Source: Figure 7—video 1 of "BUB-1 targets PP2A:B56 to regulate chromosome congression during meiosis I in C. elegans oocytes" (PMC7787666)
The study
The authors film dissected, fertilised C. elegans oocytes by spinning-disk confocal microscopy to study the role and regulation of PP2A, including its B56 regulatory subunits PPTR-1 and PPTR-2, in female meiosis I.

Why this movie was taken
It compares wild type (top row) with BUB-1(K718R,D847N) (bottom row), two point mutations in the kinase domain of endogenous BUB-1 reported to destabilise that domain. Columns: PPTR-1::GFP (endogenously tagged; grey), mCherry::histone (chromosomes; grey), and merge (GFP green, histone magenta). Frames are maximum-intensity projections, registered over time; GFP is despeckled. GFP display range is the same in both rows; the mCherry range differs, so histone brightness should not be compared between rows. Printed time is seconds relative to metaphase I (0 = last frame before chromosome separation is detected), from -80 to 340 s. Scale bar 10 µm.

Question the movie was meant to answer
Where is PPTR-1::GFP over time relative to the chromosomes during meiosis I, and does this differ between wild-type and mutant oocytes?

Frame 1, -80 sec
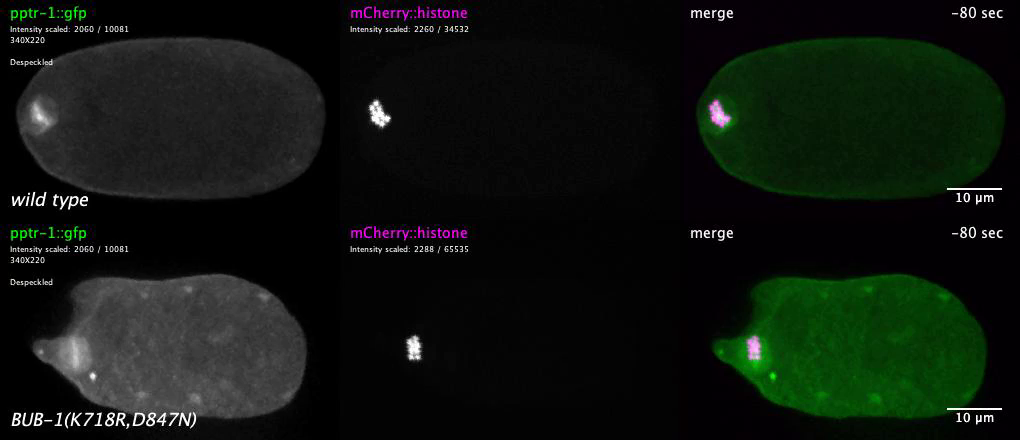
These are fertilised C. elegans oocytes in meiosis I. Each has six bivalents, pairs of homologous chromosomes still held together by cohesion, on a spindle built without centrosomes near the cortex. At anaphase I the homologues part, and one set is normally discarded in the first polar body. PPTR-1 is a B56 subunit that directs the phosphatase PP2A to its substrates, where it opposes kinases controlling chromosome alignment and separation. In other cells, BubR1 recruits B56 through a short docking motif (PMC4930772). BUB-1 is a candidate for that role here, so the experiment asks whether destabilising its kinase domain changes where PPTR-1 goes.

Both oocytes are still before separation, and in both PPTR-1 peaks as a line between the two rows of homologues, within a weaker spindle haze. The wild-type bivalents form a compact, slightly bent and tilted group; the mutant's plate is seen side-on, with its homologues in two short rows. The mutation has therefore not abolished PPTR-1 recruitment, but the mutant's line rises about a third less above its cytoplasm than the wild type's and stands out less from its haze. That could mean weaker recruitment, or a different depth or tilt; its cytoplasm is also almost twice as bright, perhaps from expression or mounting. Its distorted shape and scattered PPTR-1 foci may reflect dissection rather than genotype.

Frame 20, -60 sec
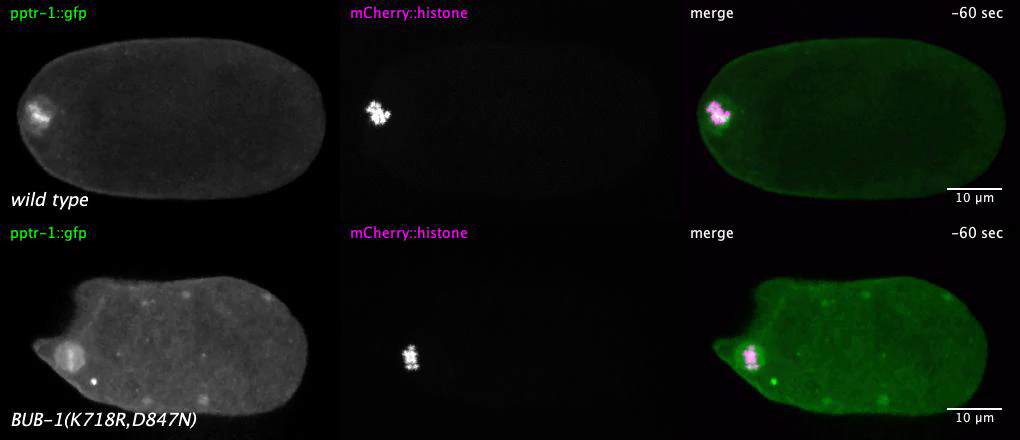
Both oocytes are still in metaphase: the homologues have not parted, but the spindles are being repositioned. In the wild type, the bivalent group has swung by about 15 degrees to a more oblique angle and looks more irregular, and the PPTR-1 line has turned with it. PP2A-B56 is therefore tied to the chromosome plate, although a spindle turning as a whole would carry a spindle-bound pool in the same way. In C. elegans oocytes, the APC/C-dependent steps before anaphase include spindle shortening and rotation toward the cortex, so this may be the start of that, although a projection cannot exclude tumbling in depth.

The mutant keeps its side-on plate, with PPTR-1 still in a line along the middle. Its PPTR-1 haze has become rounder, slightly smaller and more sharply set off from the cytoplasm, which would fit spindle shortening. The whole spindle has slipped nearly 2 µm, mostly sideways toward the flank of the egg's narrow end, and a nearby cytoplasmic focus moved the same way, so local cytoplasm probably shifted with it. PPTR-1 recruitment persists in the mutant, though its line still stands out less from the haze than in the wild type.

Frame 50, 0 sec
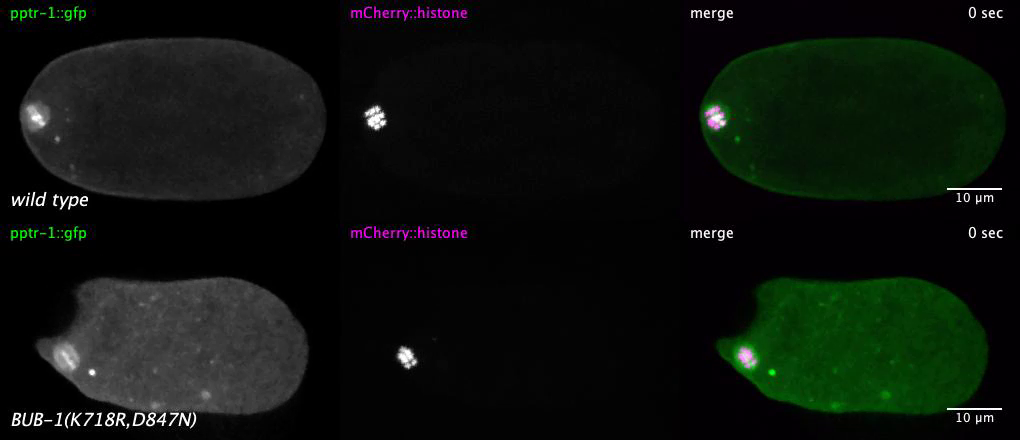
Both oocytes have reached the brink of anaphase I. Time 0 is the last frame before separation is detected, so the gaps between chromosome rows are not yet anaphase movement. In the wild type, the irregular bivalent group settled into oblique rows by about -40 s, with PPTR-1 as a sharp line along them. By 0 s that line is thicker and patchier, though about as long, within a compact haze against the cortex. PP2A-B56 could be redistributing as cohesion is about to be cut, but the histone pattern changed too, so a turn in depth could also explain it.

The mutant plate has tilted steadily, by about 25 degrees since -60 s, while its PPTR-1 haze narrowed to an oval, consistent with continued spindle rotation and shortening. Its PPTR-1 line still runs between the chromosome rows, with darker bands along its flanks. PPTR-1 therefore stays between the homologues until separation in the mutant, at about two thirds of the wild-type line's height above cytoplasm. Small cytoplasmic PPTR-1 foci now appear in the wild type too, so foci are not unique to the mutant.

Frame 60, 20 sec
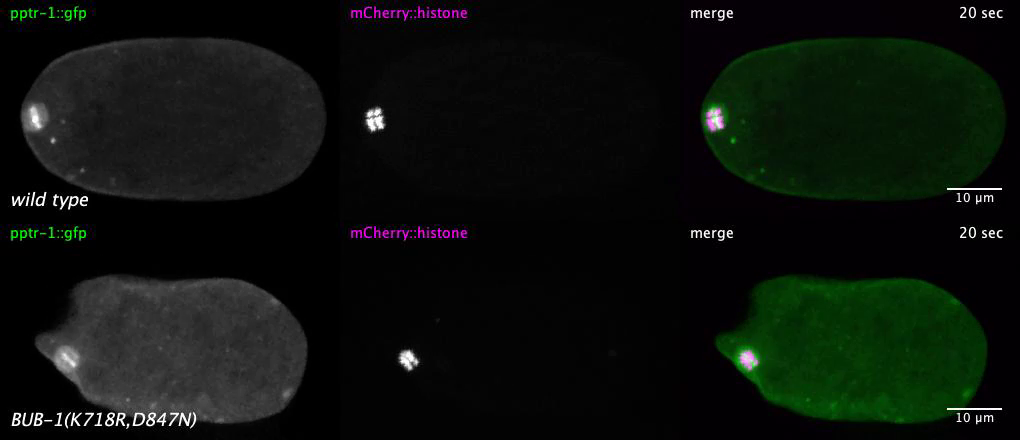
Both oocytes are now entering anaphase I: by the movie's timing, this is the first time point with detected homologue separation, although the rows have moved apart very little. In the wild type, the bivalents have turned into two clean rows facing the cortex at the egg tip, so one set is positioned for expulsion. PPTR-1 forms a sharp, bright line between them. The thick, patchy line at 0 s was therefore more likely a matter of viewing angle than PP2A-B56 redistributing. At this first step, PPTR-1 stays mainly between the homologues rather than leaving with them, probably at the ring-shaped protein complexes around the mid-bivalents.

The mutant also keeps a PPTR-1 line between its rows, still tilted and less distinct from the haze, which has contracted further. Its bright focus near the spindle has gone, probably by moving out of the imaged depth. So far, the mutation has not visibly displaced PPTR-1.

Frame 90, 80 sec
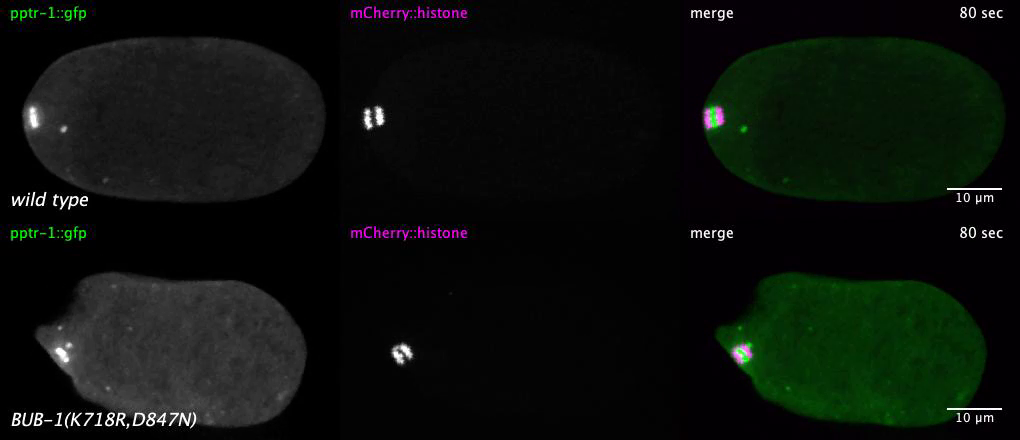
Both oocytes are now in anaphase I: once cohesion between homologues is cut, their chromosome sets are being driven apart while PPTR-1 stays behind in the gap. In the wild type, two straight rows separate gradually to roughly 2 µm apart, and PPTR-1 forms a solid bar about 3.4 µm long between them, now bright enough to reach the top of the display range. PP2A-B56 therefore does not leave with either homologue set. In C. elegans oocytes, mid-bivalent ring complexes are released from the chromosomes at anaphase onset and disassemble as anaphase proceeds (PMC6138424); PPTR-1 probably travels with them. Its surrounding haze has lost a little under half its excess over cytoplasm since 20 s, so the spindle pool is declining while the middle pool is kept.

The mutant homologues also separate, but as two bowed, tilted rows. Their PPTR-1 line brightens, reaching the display limit by 60 s, and becomes slightly shorter and patchier, with additional foci beside it. That could reflect viewing angle, disorganised midzone material or nearby cytoplasmic foci. With the haze reduced by about a third, the line now stands out clearly, so any earlier weakness in recruitment was partial.

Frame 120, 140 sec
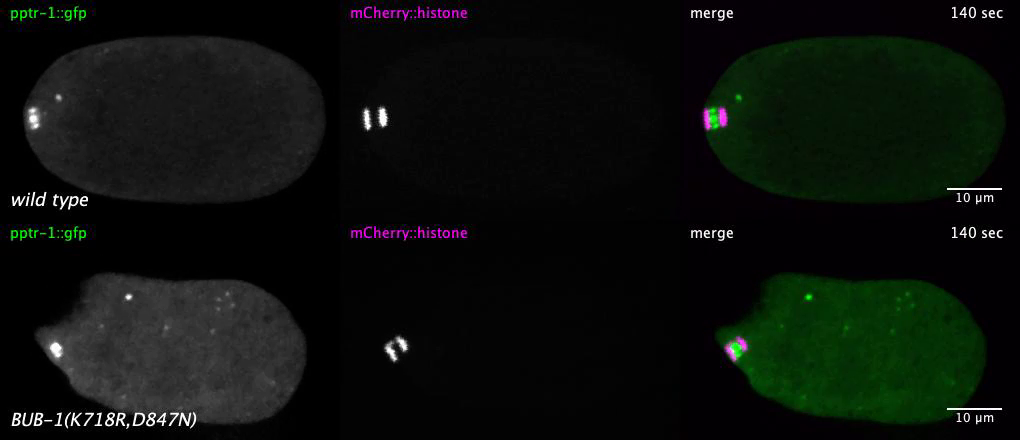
Both oocytes continue through anaphase I, and the PPTR-1 left in the midzone is now being remodelled. In the wild type, the homologue rows move from roughly 2.1 to 2.9 µm apart; the outer row stays against the cortex, so most of the added distance comes from the inner row moving into the egg. The PPTR-1 bar keeps its length of about 3.4 µm but by 120 s is beaded into a few clumps midway between the rows. These are probably remnants of the mid-bivalent rings, which in other work flatten by mid anaphase and are gone by late anaphase (PMC6138424). The spindle haze has now mostly gone, and PP2A-B56 is still not carried off with either homologue set.

The mutant homologues also move apart, reaching about 2.5 µm, a little behind the wild type, though their tilt may hide some distance. Their PPTR-1 condenses into one thick, bright patch about 2.5 µm long between the rows. The foci beside it have gone, so they were more likely passing cytoplasmic foci than disorganised midzone material. Midzone PPTR-1 therefore persists in both genotypes; one oocyte of each cannot show whether clumps versus patch is a genotype effect.

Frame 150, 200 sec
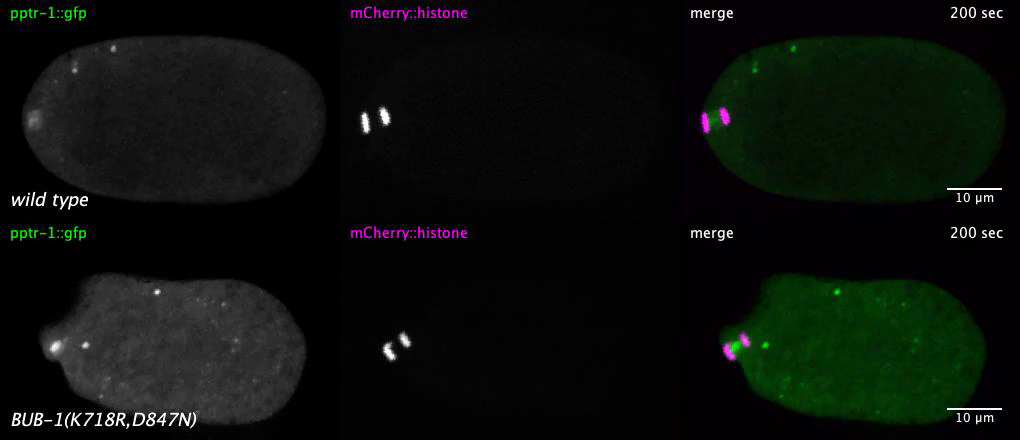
PPTR-1 is now leaving the midzone as anaphase I continues. In the wild type, the clumps between the homologues dim from 160 s and blur into a faint, diffuse patch by 200 s, losing more than half their excess over cytoplasm, while the rows move from roughly 2.9 to 3.7 µm apart. Cytoplasmic signal changes little, so bleaching is unlikely to explain this local loss. PP2A-B56 is probably released as the mid-bivalent ring remnants disassemble; in other work BUB-1 also turns diffuse and is lost from between the homologues in late anaphase (PMC6679583), so PPTR-1 may leave with its candidate recruiter. Separation goes on despite the decline.

The mutant's homologues now reach about 3.6 µm, so their earlier lag was small or partly due to tilt. Its midzone patch also dims, mostly after 160 s, and by 200 s stretches along the separation axis, yet it stays brighter than in the wild type. That could mean slower release, but its brighter cytoplasm and single-oocyte sampling limit the comparison. The egg tip around the outer homologues becomes rounder and more pinched, perhaps early polar body formation or deformation of this already misshapen oocyte.

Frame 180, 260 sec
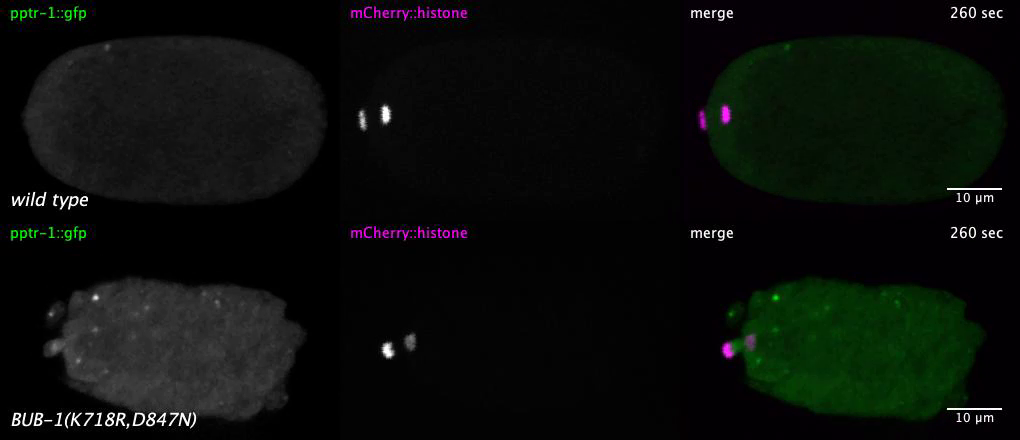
PPTR-1 has now all but left the wild-type midzone: its diffuse patch fades through 220 s, falls to less than a tenth of its peak excess by 240 s and is hardly distinguishable from cytoplasm. The homologue sets still move from roughly 3.7 to 4.4 µm apart, so late separation does not require visible midzone PP2A-B56. The outer set now sits at or just beyond the edge of the cytoplasm, consistent with polar body formation, though no membrane marker shows closure.

The mutant's homologues also reach about 4.4 µm. Its midzone PPTR-1 dims into an elongated smear, but remains visible in the small protrusion holding the outer set. Release may be slower, or the protein may be trapped there. One set dims in each oocyte, the wild type's outer and the mutant's inner, probably by drifting out of the imaged depth.

From 240 s, the mutant surface becomes scalloped and a lobe without chromosomes appears beside the protrusion. In C. elegans, contractile actomyosin makes shallow ingressions over the whole cortex during polar body extrusion (PMC10569601), which probably explains this; the wild-type outline ripples only slightly.

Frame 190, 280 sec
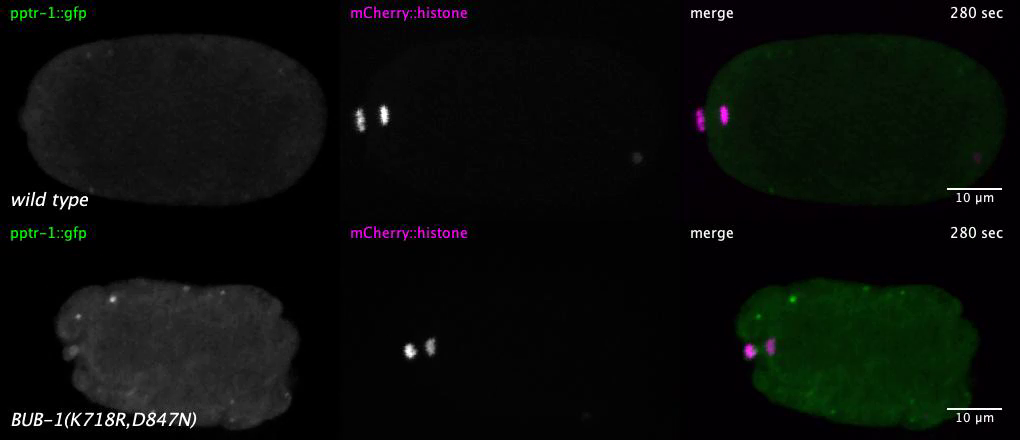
Polar body formation is the main activity now. In the wild type, a small, faint bud of cytoplasm is visible around the outer homologue set, while the inner set stays in the egg about 4.4 µm away. Separation has slowed almost to a halt since 260 s, and midzone PPTR-1 has not returned.

The mutant cortex is remodelling strongly. The lobe without chromosomes is no longer separate; it and its PPTR-1 focus have merged into a larger swelling, so it was a surface bulge, not a polar body. The tip now swells as lobes on both sides of the outer set, which lies in a notch between them. Both sets have moved about 4 µm inward while the far end of the egg moved little, and they now lie closer together, about 3.8 µm instead of 4.4 µm. This fits contractile cortex pushing cytoplasm around the spindle, so extrusion may not be complete. In other work, reducing BUB-1 lengthens such ingressions (PMC10569601), so the genotype could contribute, but this oocyte was misshapen from the start. Only a small PPTR-1 patch remains beside the outer set, in line with slow release, although cytoplasmic signal drops in both oocytes at this time, suggesting a change in imaged depth.

A faint histone spot at the far end of the wild-type egg is probably sperm chromatin, which in C. elegans usually lies opposite the meiotic spindle.

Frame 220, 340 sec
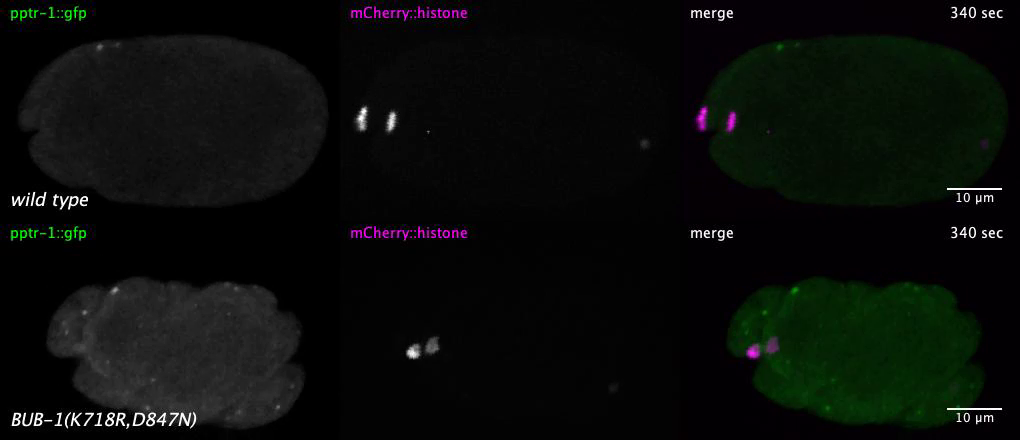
The last PPTR-1 patch near the mutant's homologues disappears while polar body extrusion remains unresolved. The patch shrinks at 300 s, is only a faint swelling beside the outer set at 320 s and cannot be distinguished by 340 s, so PP2A-B56 eventually clears in both oocytes, later in this mutant. The small foci in the neighbouring lobe are away from the homologues, so they are probably unrelated cytoplasmic foci.

In the wild type, separation resumes after its pause: from 300 s the gap grows from about 4.5 to 5.4 µm, mainly through inward movement of the inner set. A notch forms beside the outer set from 320 s and deepens, probably actomyosin ingression, and a shallow furrow indents the egg's flank.

The mutant's furrows are deeper, and one lobe swells as a groove cuts it off from the egg. The outer set sits in the cleft at its base, with no clear polar body. The homologues do not separate further: they stay about 4 µm apart to 320 s and measure about 3.5 µm at 340 s, while the inner set looks broader and dimmer, from tilt, defocus or perhaps early decondensation.

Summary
In *C. elegans* oocytes, PPTR-1 directs the phosphatase PP2A to bivalents on an acentrosomal spindle. From -80 to 0 s, PPTR-1 forms a line between the homologues in both oocytes within a spindle haze, probably at the mid-bivalent rings, and the line turns with the chromosomes as the spindles tilt and probably shorten. When separation is detected at 20 s, PPTR-1 stays in the gap rather than leaving with either set, while the haze falls by a third to almost a half by 80 s and is mostly gone by 120 to 140 s. The midzone PPTR-1 gathers into clumps (wild type) or one patch (mutant) by 140 s, probably as ring remnants are remodelled while the central spindle forms. PPTR-1 then clears: almost completely by about 240 s in the wild type, and between 300 and 340 s in the mutant. Homologues reach about 4.4 µm apart in both by 260 s; the wild type's then go on to about 5.4 µm, whereas the mutant's fall back to 3.5 to 4 µm as the cortex deforms around them. Neither oocyte shows clear completion of a polar body.

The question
PPTR-1 sits between the homologues before anaphase, remains there as they part, then disappears. This sequence is the same in both oocytes, so the kinase-domain mutations did not prevent recruitment or midzone retention (-80, 0, 20, 80 and 140 s). Two differences are visible. Before anaphase the mutant's line rises about a third less above its cytoplasm (-80 to 0 s), and later its midzone signal lasts longer (200 to 300 s). Half the midzone signal is gone by roughly 140 to 200 s in this wild type and four wild-type oocytes in companion movies, but only by about 225 s in this mutant. The movie answers the location question clearly but the comparison only partly: there is one oocyte per genotype, spindle tilts differ, and the midzone signal saturates the display from about 60 to 180 s. It does not itself test whether BUB-1 recruits PPTR-1; in companion movies the PPTR-1 line is missing after bub-1(RNAi) and largely lost in BUB-1(L282A,V285A).

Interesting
1. Wild-type homologues move from roughly 4.1 to 5.4 µm apart after midzone PPTR-1 has almost gone. Late separation may not need PP2A-B56 there, although PPTR-2 or undetected PPTR-1 could act. The timing is fairly secure, the interpretation weak. Test: image both B56 subunits and acutely deplete them after anaphase starts.

2. Midzone PPTR-1 clears later in this BUB-1 mutant. In other work BUB-1 targets the SUMO protease ULP-1 to the rings and so promotes their disassembly (PMC6138424); a weakened BUB-1 could slow that, but this is a guess from one oocyte. Test: follow SUMO, BUB-1 and PPTR-1 together in many mutant oocytes, at exposures that do not saturate.

3. The mutant cortex forms deep lobes from 240 s, and its outer set ends in a cleft without a clear polar body. BUB-1 depletion increases cortical ingression (PMC10569601), so the genotype could contribute. However, this oocyte was misshapen from the start, and the same mutant in a companion PPTR-2 movie forms a clear bud with only a small lobe beside it by 200 to 240 s. Test: score extrusion in many oocytes, including in utero, with membrane and myosin markers.

